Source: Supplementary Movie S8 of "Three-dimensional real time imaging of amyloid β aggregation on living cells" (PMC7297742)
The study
The authors mix a fluorescent quantum-dot probe with amyloid β42 (Aβ42), a peptide linked to Alzheimer's disease, and film its aggregation, mostly around cultured rat PC12 cells.

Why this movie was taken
It follows the peptide in vitro, without cells, to compare with the cell experiments. 25 µM unlabelled human Aβ42 and 25 nM QDAβ (quantum dots coupled to Aβ40, which co-assemble with Aβ42) were incubated at 37 °C in a well of a 1536-well plate, in PBS with 5% ethanol and 3% DMSO. Red is QDAβ fluorescence. Single panel; each frame is a maximum intensity projection of a confocal z-stack (2.5 µm steps), one every 3 min. The printed clock (h:min:s) runs from 1:48:01 to 14:30:01; the stated incubation was 24 h. Scale bar 10 µm.

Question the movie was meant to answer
How does the labelled Aβ42 signal behave over time in solution without cells: when and where does it appear, and does its size, shape or position change?

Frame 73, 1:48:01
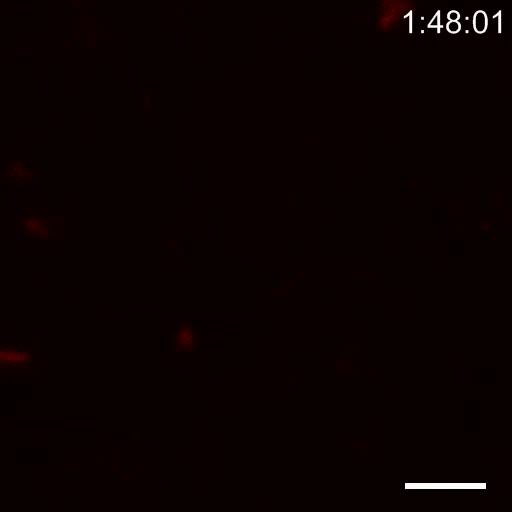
Aβ42 is a short, sticky peptide that assembles by itself. In other in vitro work, monomers slowly form nuclei, which then elongate by adding monomer at their ends, while fibril surfaces seed further nuclei [PMC5578932]; the result is a lag, a fast growth phase and a plateau as free peptide runs out. Here 25 µM unlabelled Aβ42 does the assembling, and QDAβ, at about one part per thousand, reports it by co-assembling: dispersed probe gives only a faint haze, whereas probe gathered into an aggregate becomes a bright spot. With no cells present, there are no membranes, uptake or proteolysis to steer the process, so the movie tests what the peptide does alone in warm buffer.

Through the first 1 h 48 min most of the peptide is probably monomeric or in assemblies too small or too sparsely labelled to resolve. QDAβ is concentrated in a handful of scattered, dim particles that were already there at clock 0:00, so they came with the mixture or formed before filming. They stay in place and gain probe at different rates: two roughly double in brightness, one triples and one gains only about a third, the clearest ending near 2 µm wide at half height. That favours aggregates adding peptide where they lie, although clumped quantum dots at their cores, or brightening of the dots themselves, cannot be excluded. Very faint patches elsewhere are still too close to background to count as structure.

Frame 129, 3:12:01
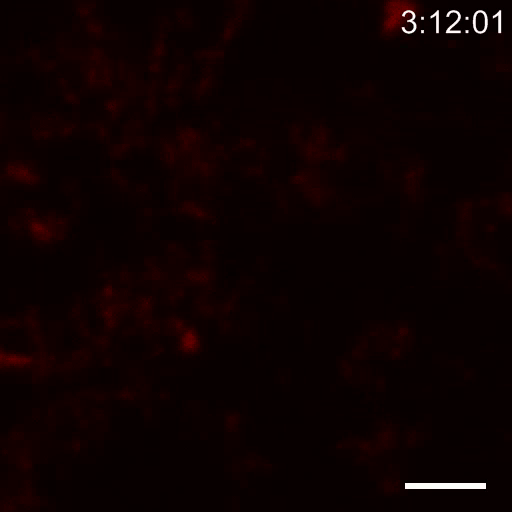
Aβ42 appears to have left its quiet phase and begun visible assembly. QDAβ gathers into faint patches by about 2:10–2:30, then brightens and spreads faster from about 2:36, leaving loose, granular clusters up to 10–15 µm wide and several short strands. Probably growing fibrils are collecting into tangles and carrying co-assembled probe with them, though individual fibrils cannot be resolved. Many clusters strengthen in place, favouring local growth, but preformed aggregates are also in the liquid: at 3:03 several patches cross the bare area on the right and are gone three minutes later. Sudden arrivals between the upper clusters could therefore be settling material.

The original particles stay put, and three at the left and centre keep growing, brightening about 1.7- to 2-fold since 1:48. They still hold only about a tenth of the labelled signal by 3:12, down from about a third, so most new material is gathering elsewhere. An arc of it forms around one small particle that itself gains little, with a gap between them. Assembly is patchy, as expected if scattered nuclei seed further growth nearby. Some of the faint patchiness at 1:48, especially two patches now occupied by clusters, was probably early aggregate.

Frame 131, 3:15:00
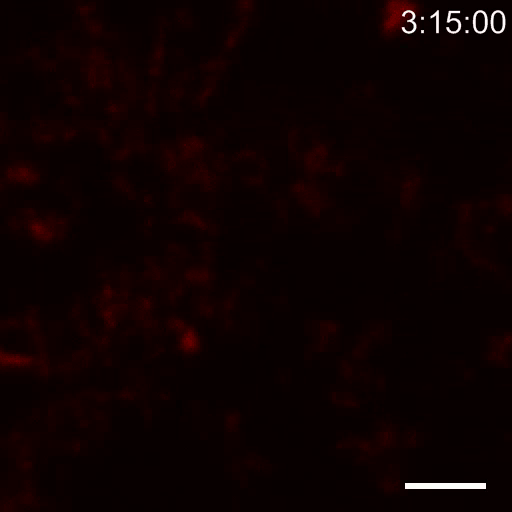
Preformed Aβ42 aggregates are still moving past or over the deposit while most of it holds still. The bright end of the loose granular cluster nearest the lower right was only a visitor: it appeared by 3:12, was absent at 3:09, and is gone again at 3:15. The V-shaped core beneath it keeps its outline. Fresh patches now lie a few micrometres away on the cluster's other side, and another about 3 µm wide appears at the neighbouring edge of the field.

Monomer addition alone would not explain signal vanishing from one place as it appears in another. More likely loose aggregates are drifting through the imaged depth, touching or passing over anchored material, perhaps carried by gentle convection; frames three minutes apart cannot show whether these patches are one aggregate or several. The cluster just below, the arc and the original particles stay put, ruling out movement of the whole field.

Elsewhere, labelled aggregate changes too little to show growth over so short a step. This strengthens the earlier suggestion that transport or settling adds to local growth, so a new spot need not mark a new nucleus.

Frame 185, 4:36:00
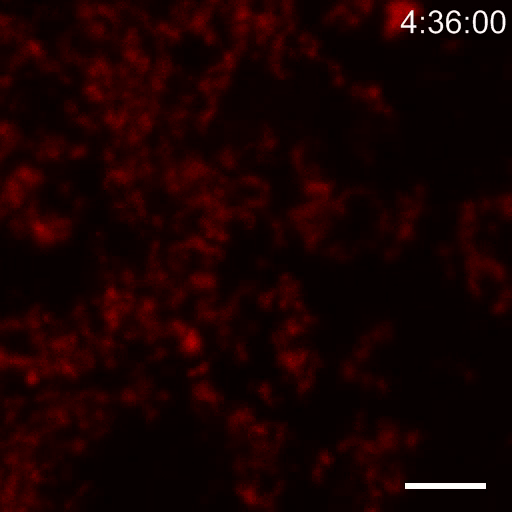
Aβ42 is now building an extensive, fixed deposit. Labelled signal has risen more than threefold since 3:15, QDAβ brightens steadily at most existing clusters, and gaps between them fill until the left half holds a nearly continuous granular mesh. Because the same clumps and pores stay recognisable as they strengthen, peptide and probe are probably adding to an anchored fibril network, perhaps helped by secondary nucleation. Fine aggregates sticking to it could look the same. The signal has not levelled off, so supply is not yet exhausted.

A second route is more abrupt. At 4:15 an open ring about 5–6 µm across appears beside the arc at the right, shifts for a few minutes, then lodges against it. Between 4:21 and 4:36, a loose chain of clumps about 15 µm long and further clusters below it appear in almost empty space and reach brightness near that of deposits that took an hour to build. Settling or drifting aggregates explain this better than local growth; with the same kind of probe, aggregates formed in solution were seen to precipitate onto fibrils on the well bottom [PMC2794548]. Not all attach: the edge patch seen at 3:15 has moved by 3:18 and is gone by 3:21. Large areas on the right remain bare, so accumulation is still patchy.

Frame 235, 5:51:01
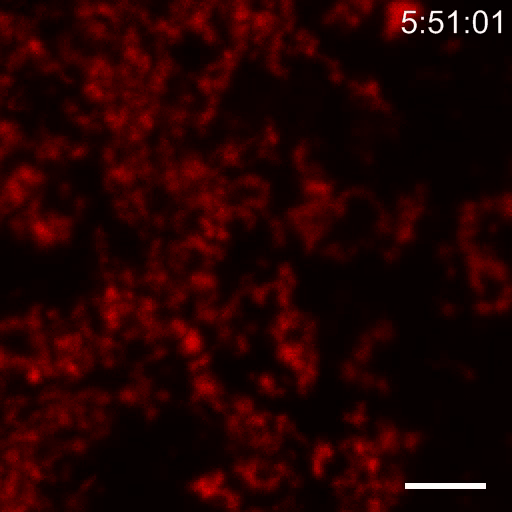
Aβ42 is now mostly thickening the network it already has, and fast: labelled signal rises by about 70% in 75 minutes. QDAβ brightens gradually through the mesh on the left and the central chain, while most branches and pores keep their positions. That chain, which arrived abruptly before 4:36, doubles its signal around a persistent small hole while shifting less than about half a micrometre. Settled aggregates therefore seem able to anchor and keep gaining peptide, by fibril growth or by capturing finer aggregates. Gain is uneven, more than twofold in the lower clusters but only about a tenth at one original particle on the left edge, so a uniform change in detection is an unlikely cause.

Transport continues too, and here capture can almost be followed. A patch beside the loose V-shaped cluster at 4:57 wanders across the bare gap, changing outline at each step. By 5:27–5:30 similar material has docked at the foot of the ring by the right edge, closing it, with a small remnant alongside; both stay to 5:51. It is probably one tumbling aggregate. Between 5:12 and 5:24 a bright cluster roughly 6 µm long appears at the lower edge as the neighbouring clump changes outline, suggesting settling or rearrangement. Much of the right side remains bare, and without a clear plateau, labelled material is probably still available.

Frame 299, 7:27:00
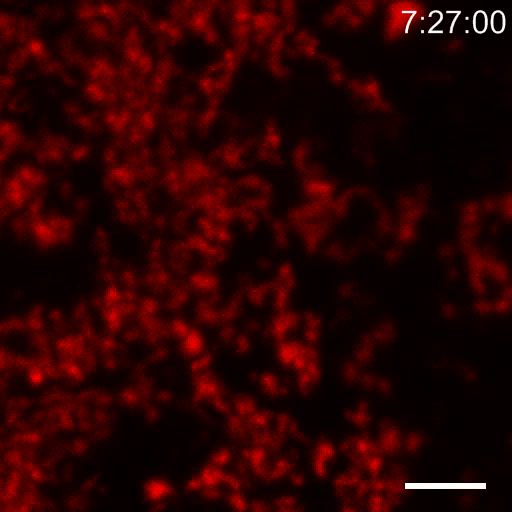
Aβ42 is still assembling, but the rate is falling. Labelled signal rises by nearly 30% over these 96 minutes, mostly as the QDAβ-labelled mesh brightens in place with nearly all its branches and pores kept. The rate drops from roughly a fifth of the final signal per hour near 6:00 to less than a tenth by 7:00, while most of the bare area on the right stays empty. Free peptide, or probe able to join, is probably starting to run low; unlabelled growth or fibril maturation could continue unseen.

Rearrangement continues alongside. At 6:00–6:03 a compact clump about 3 µm wide arrives near the lower edge while the cluster beside it becomes looser and more branched. That cluster loses no signal as the clump appears, so new aggregate settling or drifting in is more likely than a broken-off piece. The clump is held only loosely: it creeps about 0.6 µm between 6:15 and 7:27 while deposits at the top and far left move 0.1 µm or less. In the central chain, the small hole opens into a notch beside a side branch, mostly by 6:06, so even anchored aggregate can still rearrange locally.

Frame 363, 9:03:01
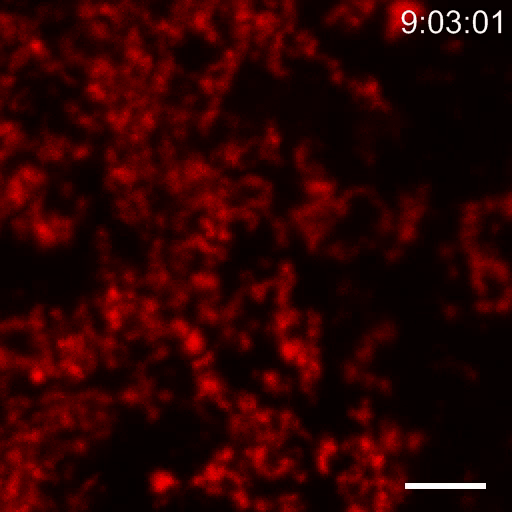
Aβ42 is settling into a plateau: over another 96 minutes labelled signal rises only about 7%, mostly in the first hour, no large cluster arrives, and the bare regions on the right stay bare. This strengthens the view that free peptide, or probe able to join, is nearly used up. It does not prove that chemistry has stopped, because unlabelled growth could be missed, and a maximum projection hides thickening behind brighter material.

The network is still mechanically soft. The compact clump near the lower edge goes on creeping, by about 1.2 µm, and the neighbouring clusters and central chain shift about 0.4–0.5 µm in roughly the same direction, gradually rather than in a jump. Deposits at the top and far left move only about 0.1 µm, so uniform stage drift cannot explain it. Probably this part of the fibril mesh is weakly anchored and is relaxing or being nudged by gentle flow. Attachment here therefore means being held in a yielding network, not rigidly fixed.

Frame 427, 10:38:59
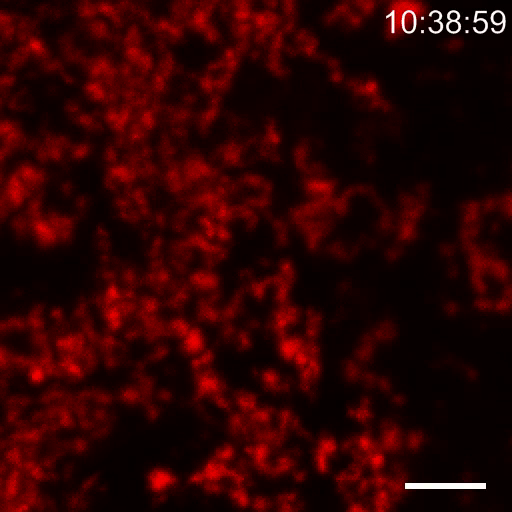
Aβ42 remains at its plateau. For a further 96 minutes the QDAβ-labelled mesh keeps its branches and pores, its signal rises by only about 3%, and the bare areas on the right do not fill. Signal is not lost either, so the deposit shows no net dissolution or shedding, and the labelled probe stays with it. That fits fibrils in near balance with a small remaining pool of free peptide, as known from other in vitro work, although slow exchange of molecules at fibril ends would be invisible here.

The soft part of the network is settling down. The compact clump near the lower edge shifts about 0.4 µm, compared with about 1.2 µm in the previous interval, while most of the field moves only about 0.1 µm. So some local movement remains, which suits a weakly anchored mesh relaxing towards rest. A faint patch about 1 µm wide appears beside the loose V-shaped cluster at 10:27, sits at that cluster's tail by 10:33 and is still there at 10:39. It is probably a late aggregate being captured, though a few minutes cannot show that it has attached for good.

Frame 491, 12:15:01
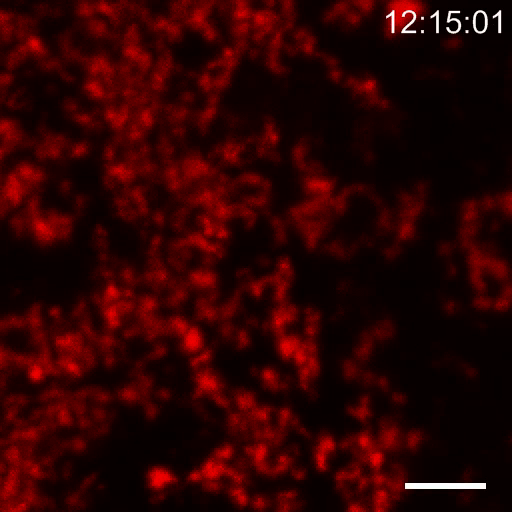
Aβ42 holds its plateau for another 96 minutes. The QDAβ-labelled mesh keeps its branches, pores and brightness to within about 1%. The chains around the central voids, where any rearrangement would be easiest to see, keep their shapes, and the bare areas on the right still do not fill. With neither net assembly nor net loss visible, the fibrils are probably exchanging only small amounts with the remaining free peptide, too little for this probe to reveal.

The network also shows no clear internal relaxation now. Clumps at the top, far left and lower edge all shift by roughly 0.2–0.3 µm in the same direction, which fits slight drift of the sample rather than movement within the mesh. The compact clump, which had outrun the rest until the last interval, now moves no farther than its surroundings, so the yielding part of the mesh has come to rest. The faint patch beside the V-shaped cluster is still present, so it has probably stuck there, but it adds almost nothing to the deposit.

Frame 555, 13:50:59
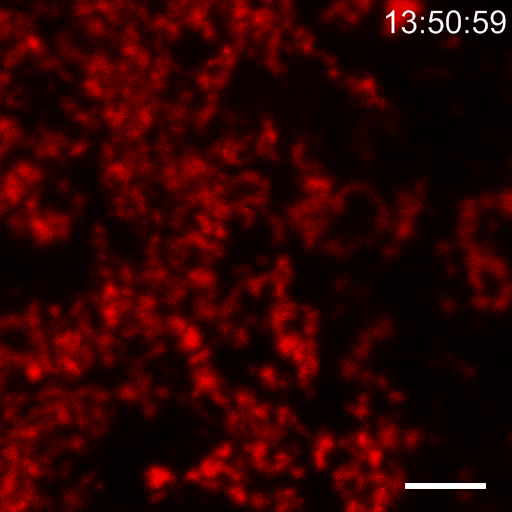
Aβ42 stays at its plateau, with no clear assembly, breakdown or rearrangement over these 96 minutes. The QDAβ-labelled mesh keeps its pores and branches, its brightness changes by only about 2%, and the bare areas on the right remain open. Even the column of clumps below the central chain, with its narrow gaps and the isolated clump beside it, keeps its pattern. Clumps across the field again move together by about 0.25–0.3 µm in the same direction, which supports sample drift rather than relaxation of the mesh.

The labelled signal has now been nearly level for almost five hours. New nuclei, if any still form, are not growing into resolvable aggregates in the empty regions, probably because too little free peptide or probe remains. The layout set by about 6 h has lasted: aggregates that grew, settled or were captured by then have stayed close to where they lodged, although some earlier patches had drifted away. Exchange at fibril ends or slow maturation could continue unseen.

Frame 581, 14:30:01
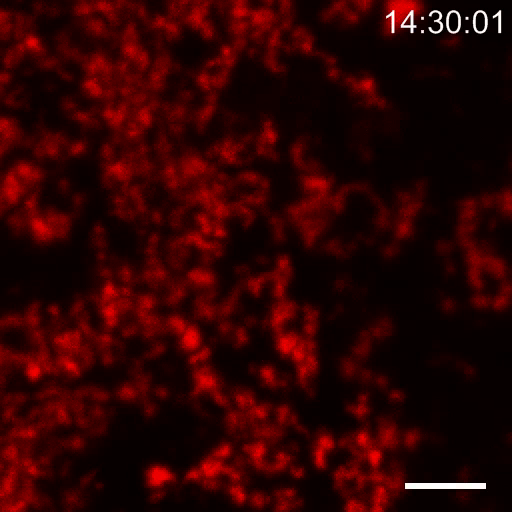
Aβ42 ends the recording still at its plateau: over these last 39 minutes the QDAβ-labelled mesh shows no growth, loss or rearrangement. Its central loops and pores keep their shapes, the compact clump near the lower edge holds its place, and the bare areas on the right stay open.

Across the whole movie, labelled Aβ42 was confined to a few small, slowly growing particles for nearly two hours, gathered widely after that, built up fastest between about 4 and 6 h, reached half its final signal near 5 h and nine tenths by about 7:45, and was almost level from about 9 h. With the same kind of probe and four times the peptide, others saw a similar course, with a lag near 1.5 h and a plateau near 12 h [PMC2794548]. It fits nucleated assembly running short of free peptide or probe, with settling and captured aggregates adding to local growth. Without cells, it still formed a patchy, porous network, so membranes are not needed for clustering or anchoring. Fibril structure and unlabelled exchange remain unresolved, and the movie stops before the stated 24 h.

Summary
Aβ42 self-assembles here without cells, and QDAβ reports this by co-assembling, so gathered probe marks aggregate. From 0:00 to 1:48 only a few dim particles were clear; they were present from the first frame and slowly gained probe in place, consistent with a lag for the bulk of the peptide. Faint patches appeared by about 2:10–2:30, and growth then quickened. By 4:36 a granular, porous mesh covered much of the left side. Two routes probably built it: local addition, since fixed clumps brightened and gaps filled, and settling or capture of preformed aggregates, since a ring arrived at 4:15, a 15 µm chain appeared between 4:21 and 4:36, and a wandering patch seemed to dock by 5:30. Some patches left or rearranged before about 6 h. Growth was fastest between about 4 and 6 h, slowed, reached nine tenths of the final signal by about 7:45 and was nearly level from 9 h to 14:30, apart from slow creep near the lower edge until about 10:39 and slight drift of the whole field. In other in vitro work, a lag, growth phase and plateau reflect nucleation, elongation, secondary nucleation and monomer depletion [PMC5578932]. This movie fits that course but does not separate those steps or resolve fibrils.

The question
The movie answers this largely for one field. Labelled Aβ42 is nearly absent until 1:48 except in a few particles, forms clear clusters by 3:12, spreads into a mesh by 4:36, reaches half its final signal near 5 h, keeps brightening past 7:27, and changes little after about 9 h. It appears patchily: dense on the left, with scattered clusters and lasting bare areas on the right. Clumps enlarge and join into branched networks, then mostly keep their shape. Most stay in place, but some arrive, leave or rearrange before about 6 h, and the compact lower clump, arriving near 6:00, creeps until about 10:39. The stated period after 14:30, depth and unlabelled peptide are not shown, and one field cannot establish typical behaviour.

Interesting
1. Arriving aggregates seem to be captured and to keep growing. The central chain appeared by 4:36 and doubled its signal by 5:51, and a patch that left the V-shaped cluster near 4:57 seems to have docked on the right-edge ring by 5:30. Aggregates may assemble in the liquid, settle and capture more peptide or finer aggregates; precipitation from solution onto fibrils was reported with the same kind of probe [PMC2794548]. I am fairly sure of the arrivals, less of the mechanism. Faster full-depth imaging, with differently labelled peptide added later, would test it.

2. Some particles present at 0:00 grew without a visible lag, yet the bulk formed elsewhere. Three roughly doubled or tripled in brightness before 1:48 and kept growing, while a fourth changed little; together the original particles held only about a tenth of the signal by 3:12. They may be preformed aggregates that elongate but seed few new clusters, or clumped quantum dots gaining a coat of peptide. I am confident of the brightening, less of its cause. Imaging probe alone, and removing particles by filtration or centrifugation before mixing, would help distinguish these.

3. Anchorage seems uneven. The compact clump near the lower edge moved about 0.6 µm between 6:15 and 7:27 and 1.2 µm by 9:03, then nearly stopped relative to its surroundings, while deposits at the top and far left moved about 0.1 µm per interval. I am fairly sure of this movement, but not whether weak adhesion, network relaxation or flow caused it. Drift-corrected tracking under gentle controlled flow, on surfaces of different stickiness, would test this.

